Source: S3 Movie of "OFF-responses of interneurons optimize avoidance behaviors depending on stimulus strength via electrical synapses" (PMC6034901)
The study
The authors touch the nose of freely moving worms with a droplet of a noxious high-osmolarity solution (the drop test), or activate sensory neurons with light. They classify each response as a short reversal (backing with 1-2 head swings), a long reversal (3 or more head swings) or an omega turn (reorientation of at least 135° following backing), and study the neurons and genes involved.

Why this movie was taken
To follow muscle calcium in wild type (WT) worms during the drop test. Body wall muscles express the calcium sensor GCaMP2 (Pmyo-3::G-CaMP2; brighter when calcium rises). Images are grayscale, with dim light added so the pharynx can be located. The drop is delivered from a glass capillary. Clips play one after another, with the behavior printed at top left: the first is labelled short reversal, the last omega turn. Recording was at 45 frames per second; playback speed, drop concentration and scale are not given.

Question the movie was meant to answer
Where and when does calcium change in the neck and body wall muscles during each type of avoidance behavior?

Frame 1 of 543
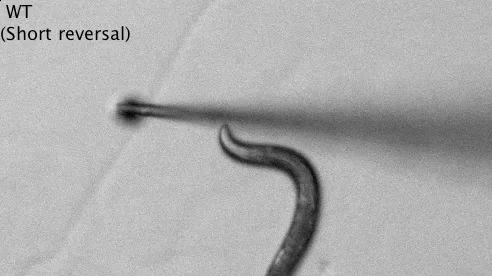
The worm bends by contracting body wall muscle on one side, dorsal or ventral, while the opposite side relaxes. Crawling on its side, it passes these bends from head to tail to move forward and the other way to back up. In other work, the foremost muscles take input from nerve ring motor neurons, the neck muscles from both nerve ring and ventral cord, and the rest from the cord, so head and neck can be steered partly apart from the body. High osmolarity at the nose is sensed mainly by the ASH neurons, which excite command interneurons such as AVA and so the backing motor neurons. The experiment asks how neck and body muscle calcium, read by GCaMP2, differs as this alarm yields a short reversal, a long one or an omega turn.

For now the worm holds a crawling posture: the nose hooks sharply to one side and the body behind curves the opposite way, which implies alternating muscle activity along its length. The drop sits at the capillary tip, still clear of the nose, so the response has probably not begun, though one frame cannot show travel direction. Added light dominates the contrast, so the pale streak inside the head cannot be read as muscle calcium.

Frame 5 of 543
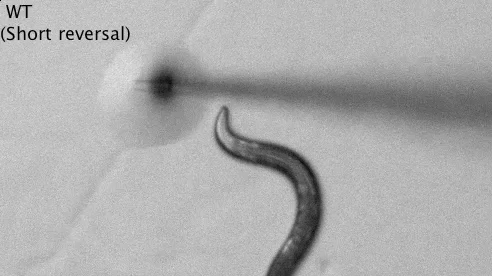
The worm is still moving its head forward, with no sign of avoidance yet. The nose pushes ahead by somewhat more than half a body width while the curve behind keeps nearly the same place, as expected in slow forward crawling, when each body segment follows the path of the one ahead. Part of this gain may be the head uncurling or the capillary's shadow clearing the tip. Probably the forward command circuit still drives the body, with head motor neurons steering the nose.

The stimulus is now being delivered: the solution leaves the capillary and spreads over the agar, its edge stopping just short of the nose. The ASH endings open to the outside at the nose tip, so they should respond only when liquid reaches them, and the absence of backing fits that. Pale patches in the neck look slightly clearer, but the capillary's shadow has also shifted, so this is not evidence of a muscle calcium rise.

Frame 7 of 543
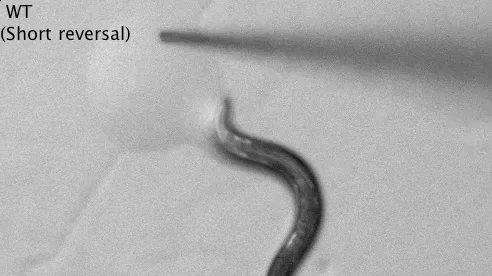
The noxious solution has now reached the worm's head, so this is probably when the alarm begins. Between one frame and the next, the drop's edge bridges the last gap and wets the head along its outer side, where the sharp outline fades into a bright meniscus. The nose tip itself is blurred by the liquid, but it probably lies within or at the edge of the wetted film, where the ASH endings would be exposed. In other work, hyperosmotic contact opens ASH channels that require the TRPV proteins OSM-9 and OCR-2, and the resulting calcium rise drives AVA and the backing circuit.

The muscles have not yet produced avoidance: the head still hooks the same way, the body curve holds its place, and the nose has not withdrawn. That fits a delay while the signal passes from sensory neurons to muscle. The pale neck patches look clearer, but liquid now bends light around the head, so they do not establish a calcium rise.

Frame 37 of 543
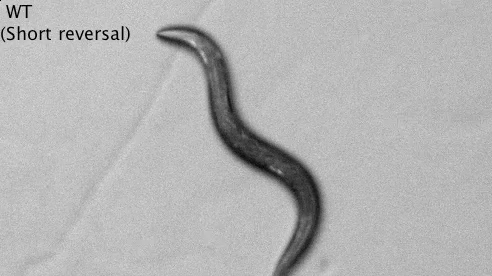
The worm has not backed away yet, although the noxious solution has now wetted its head twice. The first film thins within a few frames; then the capillary returns, releases a second drop ahead of the nose, and liquid again blurs the head before draining away. The worm crawls on throughout: a bright body spot keeps roughly the same distance from the nose and advances with it, each segment following the bend ahead. The spot may be vulval muscle, which also expresses the myo-3 reporter. Neither wetting produced instant withdrawal, so perhaps ASH received too little stimulus the first time, or command neurons have not yet switched to backing.

The head first straightens, then bends the other way, so head motor neurons probably shift excitation across the body. A bright streak strengthens in the head and anterior neck before this bend deepens, and later lies along its inner side. That fits GCaMP2 reporting calcium in the contracting muscles, but the streak begins while liquid refracts light around the head, and the lit pharynx also turns, so it is only suggestive.

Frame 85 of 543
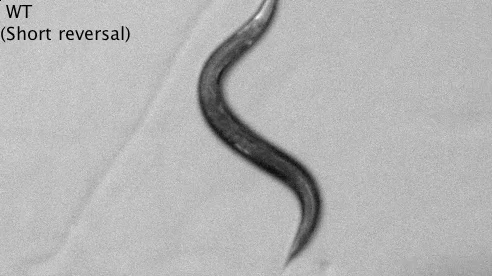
The worm has now made its short reversal: it crawls on briefly, backs by a little over one body width for about 18 frames, then goes forward again on a new heading. The bright body spot shows this, advancing at first, retreating toward the tail, then advancing past its earlier position as the tail comes into view. Backing begins about 30 frames after the second wetting of the head, so either contact, or the two together, may have triggered it, although a spontaneous reversal cannot be excluded. Probably ASH drove AVA and the backing motor neurons only briefly, and the forward circuit soon regained control.

While backing, the head swings once across to the opposite side, and that bend becomes the leading curve, turning the worm without an omega fold. The pale head and neck streak begins on the inner side, remains there as that side becomes outer, and later patches appear on the new inner side. That could be GCaMP2 following alternating contraction with a lag, but the lit pharynx also turns, so it remains suggestive.

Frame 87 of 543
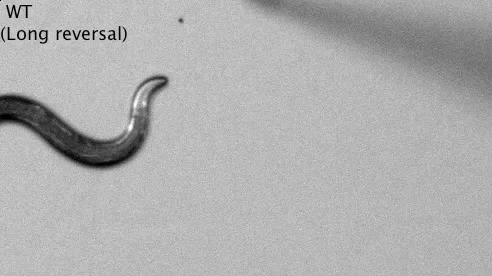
A new trial begins here, labelled long reversal, so the change of posture is not something the first worm did. This worm has probably not met the stimulus: the capillary is still a blurred shadow well away from the head and no liquid touches the nose. It therefore gives a pre-stimulus reference, although one frame cannot show which way it is crawling.

Its muscles already hold a strong bend behind the head, with the nose hooked the opposite way, so head and neck motor neurons are probably exciting opposite sides. A bright streak lies along the inner side of the neck bend, just behind what looks like the end of the pharynx. That position makes it a better candidate for GCaMP2 in contracting neck muscle than the glow farther forward, where the lit pharynx contributes. Such a signal before the drop would reflect ordinary bending, so avoidance must be judged by how it changes. Brightness should not be compared with the first clip.

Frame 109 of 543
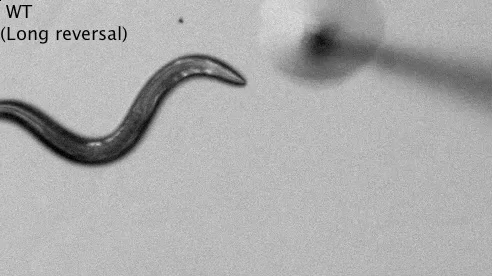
The worm is still crawling forward and has not yet met the stimulus. Its nose advances by more than two body widths, partly by uncurling, while the large curve behind stays almost in place and the body slides through it. The forward command circuit is probably still in control, and head motor neurons carry the nose's earlier hook into a full bend that grows as the head advances. The capillary first leaves a small drop well ahead, which spreads and fades without reaching the worm, and crawling does not change. It then returns and releases a larger drop, but dry agar still separates this from the nose, so ASH should be silent.

Neck calcium appears to change sides during this ordinary crawling. The streak on the inner side of the first neck bend fades as that region straightens, then a beaded line appears along the inner edge of the new bend. That fits GCaMP2 in newly contracting muscle, although the lit pharynx lies close by. A second bright patch lies inside the mid-body curve, but it seems to travel forward with the tissue, so it could be vulval muscle rather than a passing calcium wave.

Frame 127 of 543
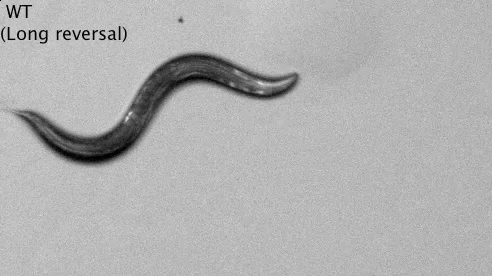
The worm reaches the noxious solution but has not yet backed away. The drop spreads over the agar just ahead, and the still-advancing nose meets its margin and slides along or into it as the liquid fades into the agar. ASH has probably now been exposed, although exactly when liquid covers the endings is unclear. The tail comes into view and the body follows the head's path, so the forward circuit still prevails. The nose's gain shrinks late, but it is also curling, so this need not mean braking.

The head straightens and then curls the opposite way, toward the drop, which looks more like continued head swinging than aversion. Patches from the earlier inner edge persist on what becomes the outer side, while another appears across the neck. Neck calcium may be changing sides with a lag, but pharyngeal light confuses this.

The mid-body patch moves with the tissue and stays bright as its segment straightens, strengthening the case for vulval muscle. If so, the nose is curling ventrally.

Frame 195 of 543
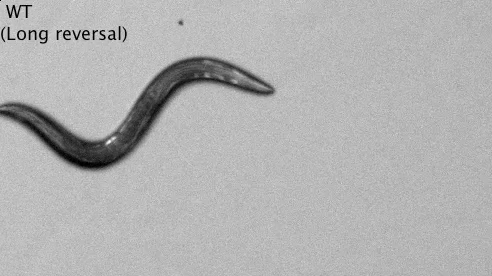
The worm has now switched from forward crawling to backing. It first advances further, carrying its nose onto the agar the drop had wetted, and the head swings to the opposite side. Progress then almost stops, and the worm reverses at a nearly even pace, withdrawing the nose by about four body widths. ASH input has probably tipped command activity from the forward circuit to AVA and the backing motor neurons; the brief near-stop fits that handover, although it comes some 45 frames after the nose met the drop.

The body slides back along its own track, so it passes again through earlier postures. This implies bending waves running from tail to head, with the head swinging as each wave arrives. One full swing is complete and a second is building, with no sign that backing has ended.

A beaded line again marks the inner side of the neck bend, fitting calcium in contracting neck muscle. The mid-body patch dims on the outer side of its bend and brightens on the inner. Vulval muscle could do this by itself: in other work its calcium rises in phase with body bends, even without egg laying (PMC5142809). Contracting body wall muscle, or tilt and focus, could also contribute.

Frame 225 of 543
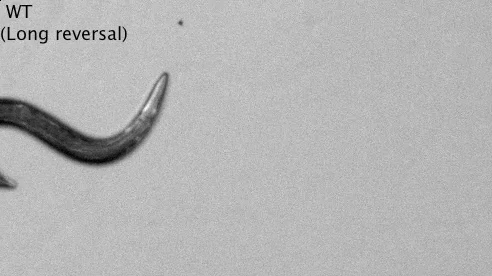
The worm keeps backing at a nearly steady pace, so the backing motor program, probably held on by AVA, has outlasted the switch itself. The nose withdraws by another four or five body widths, and the neck and head slide backward through the track the body made. A tapering tip reappears beside the trunk. It is probably this worm's tail, curled into a deep bend out of view, as could happen when tail segments lead the reversal, though another worm cannot be excluded.

The head completes its second swing since backing began, then straightens and bends the opposite way, starting a third, which is what separates a long reversal from a short one. Beaded neck patches mark the inner side at first, then persist on that side as it becomes outer, again fitting calcium that outlasts contraction, although the patches also hold fixed places in the tissue. The head streak brightens strongly, but it lies over the lit pharynx.

The mid-body patch fades as its segment leaves the inside of the bend, which strengthens the case for falling calcium in relaxing muscle, though tilt could also dim it.

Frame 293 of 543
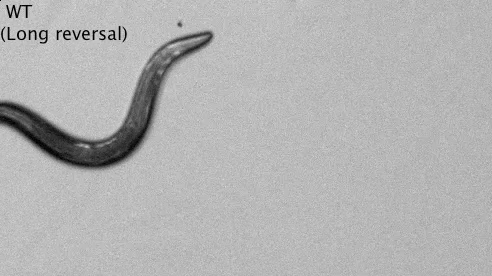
The long reversal has ended and the worm crawls forward again, so command activity has probably returned from AVA to the forward circuit. At first it keeps backing, drawing its nose in while the nearby tail slides out, and the head's third swing of the reversal reaches its full bend, which meets the definition of a long reversal. Nose and tail then nearly stop for several frames, and the nose advances as the tail withdraws. That matched movement settles the earlier doubt: the tail almost certainly belongs to this worm.

During the stop the head partly straightens but does not cross to the other side; as forward movement begins it curls sharply back toward the side of the third swing, without folding into an omega turn. The head then opens out, tips the other way and leads the body back roughly along its old heading. A streak brightens along the inner side of the curl into the neck, fitting calcium in contracting neck muscle, although the lit pharynx contributes farther forward.

What is probably the mid-body patch reappears on the same side as that curl, moves forward with the tissue and brightens inside the next bend. This again favours contracting muscle, vulval or body wall. If vulval, the curl was ventral.

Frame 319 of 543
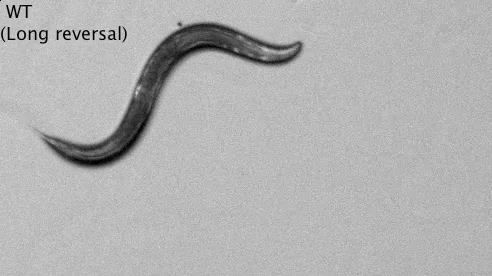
The worm keeps crawling forward, with no second reversal, so the forward circuit has held control since backing ended. The nose gains more than three body widths at a fairly even pace as the tail slides out of the rear bend. That bend stays almost fixed on the agar while successive segments pass through it, as expected of a wave running from head to tail.

Head motor neurons first deepen a bend away from the mid-body patch's side, and the nose tip then hooks back toward that side, beginning the next swing. Beaded patches follow the inner neck edge as the bend forms, fitting GCaMP2 in contracting neck muscle, though pharyngeal light still complicates this.

The mid-body patch leaves the bend with its segment, stays bright at first, then fades. Segments that replace it do not become equally bright. This favours vulval muscle, which its near-midpoint position fits, over a travelling body wall signal; its fading could still reflect calcium or tilt.

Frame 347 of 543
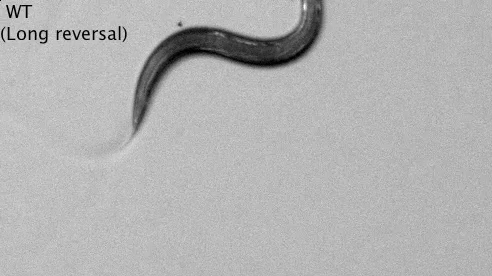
The worm continues its forward run, with no renewed backing, so the forward circuit probably still commands the body. The tail advances by about four body widths along the curved track left by earlier segments, perhaps slowing slightly late on. The rear bend travels off the tail end as the bends ahead of it stay nearly fixed on the agar.

Head motor neurons carry the nose's small hook into a full bend toward the mid-body patch's side, before the head leaves view. A bright line strengthens along the inner edge of this bend and persists into the neck, again fitting a GCaMP2 rise in contracting muscle, although the lit pharynx lies close by.

The mid-body patch moves forward with its tissue and nearly vanishes as that segment reaches the outer side of the next bend. Later, weaker streaks lie farther ahead on the same side, nearing the next inner bend. Vulval muscle still fits the patch's fixed position in the tissue, but body wall calcium falling on the stretched side, or tilt, could contribute to its dimming.

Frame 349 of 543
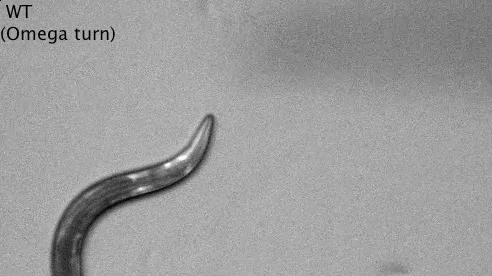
A third trial begins here, labelled omega turn, so the new posture is not a continuation of the last run. This worm is probably crawling forward and still unstimulated: its nose and neck patches shift forward together by roughly a quarter of a body width. The capillary is only a blurred shadow coming closer, and no liquid reaches the nose, so ASH should be silent.

Head and neck motor neurons already hold a moderate bend, with the body curving the opposite way behind. Two bright patches lie on the inner side of the neck bend, fitting GCaMP2 in contracting muscle, although the lit pharynx is close. Farther back, where one bend gives way to the other, patches lie on both sides, perhaps calcium falling on one as it rises on the other.

This is the baseline for the turn. In other work, omega turns are mostly ventral and need strong, sustained contraction on one side, but which side is ventral is not yet clear.

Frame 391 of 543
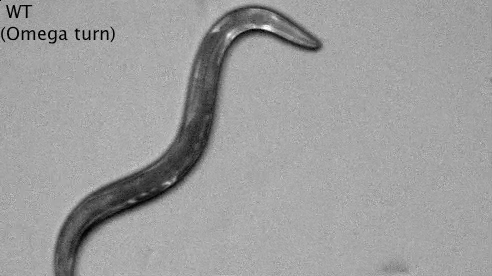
The worm is still crawling forward unstimulated, so this is probably a baseline cycle before the omega turn. The capillary's shadow withdraws from view and no liquid reaches the nose. The body slides through nearly fixed bends by about five to six body widths, fitting continued forward command drive.

Head motor neurons first deepen the existing bend, then straighten the head and carry it into a strong bend to the other side. The neck streak brightens with the first bend and persists as that side becomes outer, then a line appears along the inner edge of the new one. This fits GCaMP2 changing sides with a lag, although pharyngeal light still interferes.

The paired patches behind the pharynx move with the tissue, so I read calcium into them too readily; fixed anatomy probably contributes. Still, the one entering the inner side stays clearer.

A beaded patch farther back enters view and advances along the side toward which the head now curls. If it is vulval muscle, this bend is ventral.

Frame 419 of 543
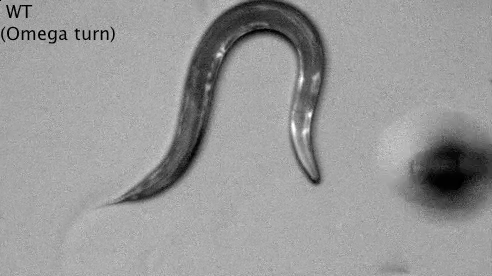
The worm is still crawling forward and has probably not yet been stimulated, so this deep curl belongs to ordinary locomotion, not to the omega turn. The body slides forward by roughly four to five body widths and the tail follows the curved track, fitting continued forward drive. The drop appears only at the end, and about two body widths of dry agar still separate it from the nose, so ASH should remain silent.

Head motor neurons first tighten the bend until the nose points partly back, then the head straightens and begins to tip toward the drop. A bright streak strengthens along the inner edge during the curl and stays on that side as it becomes outer, while patches appear opposite. This again fits GCaMP2 lagging the bend, with pharyngeal light a confounder.

The beaded patch stays near mid-body, visible on both outer and inner curves, which favours vulval muscle. The deep curl was then probably ventral, making it a useful comparison for the coming turn.

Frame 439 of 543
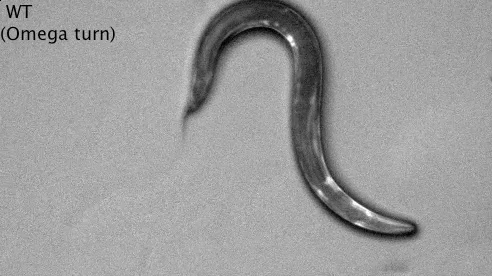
The worm is still crawling forward, although the noxious solution has now met its nose. Early in the interval the drop flashes outward across the agar within a frame or two, its margin reaches the nose, and a halo softens the nose outline for several frames before the film fades. ASH is probably exposed from that moment. The nose nevertheless gains about three and a half body widths and the tail follows, so the forward circuit still commands the body.

Head motor neurons swing the head from the earlier curl to the other side, away from the beaded mid-body patch. If that patch is vulval muscle, this bend is dorsal. A bright streak strengthens along its inner edge, then breaks into patches, with others visible on the outer side. That fits GCaMP2 rising in contracting neck muscle, but liquid at the head and rolling of the lit pharynx could also shift the pattern.

The mid-body patch travels with its tissue through the rear bend and brightens on the inner side, so contraction probably adds calcium to fixed vulval muscle.

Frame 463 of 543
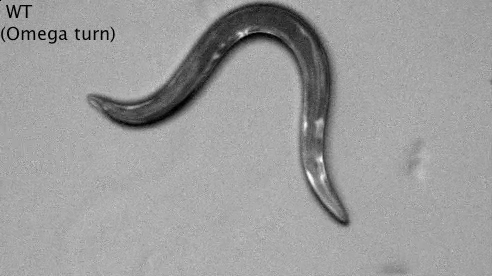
The worm has begun backing, the step that leads into the omega turn, so command activity has probably passed from the forward circuit to AVA and the backing motor neurons. The nose first advances and dips toward the mid-body patch's side, then almost stops, and afterwards withdraws by two to three body widths. The patch reverses direction with it, sliding tailward through a bend that stays nearly fixed. Withdrawal starts about two dozen frames after the liquid met the nose, which fits a response to ASH exposure.

The tail now leads: its thin spike folds back, probably passively, and a new bend forms behind, away from the patch's side. A fine streak along that bend's inner edge fits GCaMP2 in contracting tail muscle, well clear of the pharynx.

The nose's brief hook straightens, with no omega fold yet. A bright line lies along the head's presumed ventral edge, now slightly outer. It could be lingering or early ventral calcium, but the lit pharynx makes this uncertain. The mid-body beads stay bright on the inner side.

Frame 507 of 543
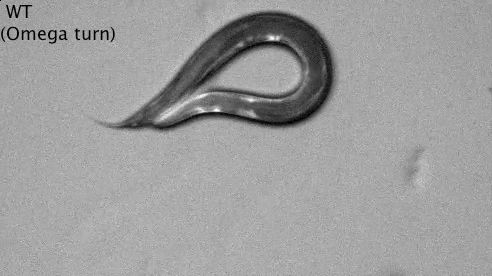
The worm now makes its omega turn: backing ends, and the presumed ventral side of head and neck contracts so strongly that the head folds onto the body. The tail keeps leading at first and the head straightens, then curls inward. As the curl tightens, the tail starts to follow forward, so forward drive probably returns while the bend is still deepening. The nose reaches the trunk and slides along it toward the tail, closing a loop.

GCaMP2 probably reports this contraction: beads along the inner neck merge into a bright, continuous line reaching back to where the pharynx meets the darker gut, while outer patches weaken. The line then fades in the neck, and patches brighten on the opposite side as the head begins a counterbend. Pharyngeal light is less able to explain this one-sided rise and fall. The inner neck is only slightly brighter than in the deep curl before contact, and the bend about a quarter sharper, so calcium may scale with contraction rather than mark a separate event; the display is close to its limit, so a larger difference could be hidden.

The mid-body patch lies inside the loop, supporting a ventral turn if it is vulval muscle. In other work, SMD and RIV motor neurons are implicated in such ventral bends (PMC3614513).

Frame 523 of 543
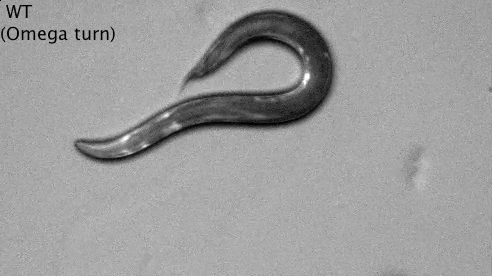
The worm exits the omega turn by crawling forward out of its own loop, so the forward circuit has probably taken over fully. The nose slides past the tail and gains nearly three body widths, while the tail withdraws by a similar amount and opens the loop. The deep bend stays almost fixed on the agar as successive segments enter it, so a head-to-tail wave now carries it toward the tail. The head heads almost opposite to the rear trunk, fitting the reorientation that defines this class.

The neck's counterbend moves back along the body, and the nose then hooks toward the presumed ventral side, so head motor neurons have resumed alternating. The ventral neck line breaks into patches, fitting falling calcium. The opposite patches travel with the tissue and outlast their bend, so lag or fixed anatomy contributes, and I leaned too heavily on their brightening.

The mid-body patch brightens as it enters the tightest inner curve, well clear of the pharynx, which fits calcium in contracting vulval or ventral body wall muscle.

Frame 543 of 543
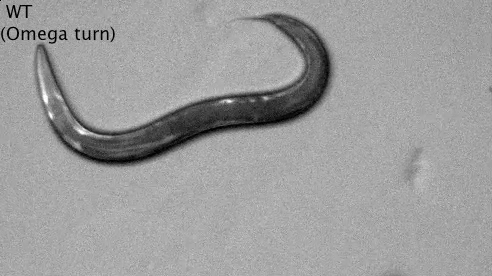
The worm has left the omega turn and crawls on without backing, so the forward circuit probably holds control as the movie ends. The nose and tail each advance by about three body widths, and the loop opens as the tail follows the nearly fixed rear bend. Head motor neurons build the nose's hook into a broad, presumably ventral bend that stays open, so the extreme ventral drive of the turn has not returned.

Of the paired patches behind the pharynx, the inner one stays clear while the outer weakens, fitting GCaMP2 following contraction. Farther forward, bright outer patches persist, so lag or pharyngeal light still blurs the pattern.

The mid-body patch dims and breaks into beads as it leaves the tight curve, fitting falling calcium, but the segments replacing it do not brighten equally. That favours vulval muscle over a travelling body wall signal. The strongest neck signal thus remains the continuous ventral line during the fold, but the worm's deep curl before contact came close to it, and one clip per behaviour cannot establish a rule.

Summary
Worms bend by contracting dorsal and ventral muscle alternately. Nose osmotic stress, known to act mainly through ASH, shifts command activity from forward crawling to AVA-driven backing. Times are movie frames, since the interval between displayed frames is not given.

- Short reversal (1-86): the solution wetted the head at frame 7 and, from a second drop, at 13. The worm crawled on, backed a little over one body width with one head swing (about 45-63), then moved forward on a new heading.
- Long reversal (87-347): a first drop (97-99) missed the worm; a second met the nose at about 111-115. Backing lasted from about 162 to 250 with three head swings. After a short stop the worm crawled forward from about 258.
- Omega turn (348-543): the drop reached the nose at about 423, after ordinary crawling. Backing ran from about 447 to 481. The presumed ventral side of head and neck then folded onto the trunk, and the worm crawled out of its loop by 523.

In all three, head motor neurons probably kept shaping bends as travel direction changed.

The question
The movie answers this partly. In every clip the inner side of a neck bend is the brighter side, during crawling and backing alike (correlation with neck curvature about 0.85-0.9). Over a whole clip the best match is within about two frames, although single side changes lag or lead by more. In the long reversal, inner neck brightness while backing (195-242) is no higher than in forward crawling (95-150). The omega fold shows the brightest, most continuous ventral neck line (486-496), but only slightly above the worm's own deep curl before contact (404-412). Neck signal therefore follows bending more clearly than it separates the behaviours. Farther back, the inner edge also tends to brighten, about four times more weakly in the omega clip (396-494), apart from the mid-body patch, which is probably vulval muscle. Pharyngeal light, refraction, tilt, display limits and one clip per behaviour prevent firm comparison.

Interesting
1. The mid-body patch brightens inside bends and dims outside them in all three worms, forward and backward. Vulval muscle calcium is known to follow body bends (PMC5142809); here that coupling seems to persist through escape. The brightness change is fairly certain, its source less so. Vulval-muscle GCaMP with a calcium-insensitive red reference, with and without motor neuron silencing, would test this.

2. The tail begins following forward at about 482 while the omega bend is still tightening, until at least 494. Forward drive may therefore return before ventral head drive ends, implying separate control. I am fairly sure of the movement but not the circuit. Imaging AVA, AVB and the SMD and RIV neurons together, then silencing each during the fold, would test it.

3. The worm makes a deep, probably ventral curl before contact (391-419), without backing, and its neck signal nearly matches the fold's. Omega turns may extend ordinary steering rather than use a separate program. The curl is clear; this interpretation is tentative. Comparing curvature and ratiometric ventral neck calcium between such curls and omega turns, in normal and RIV-ablated worms, could distinguish them.

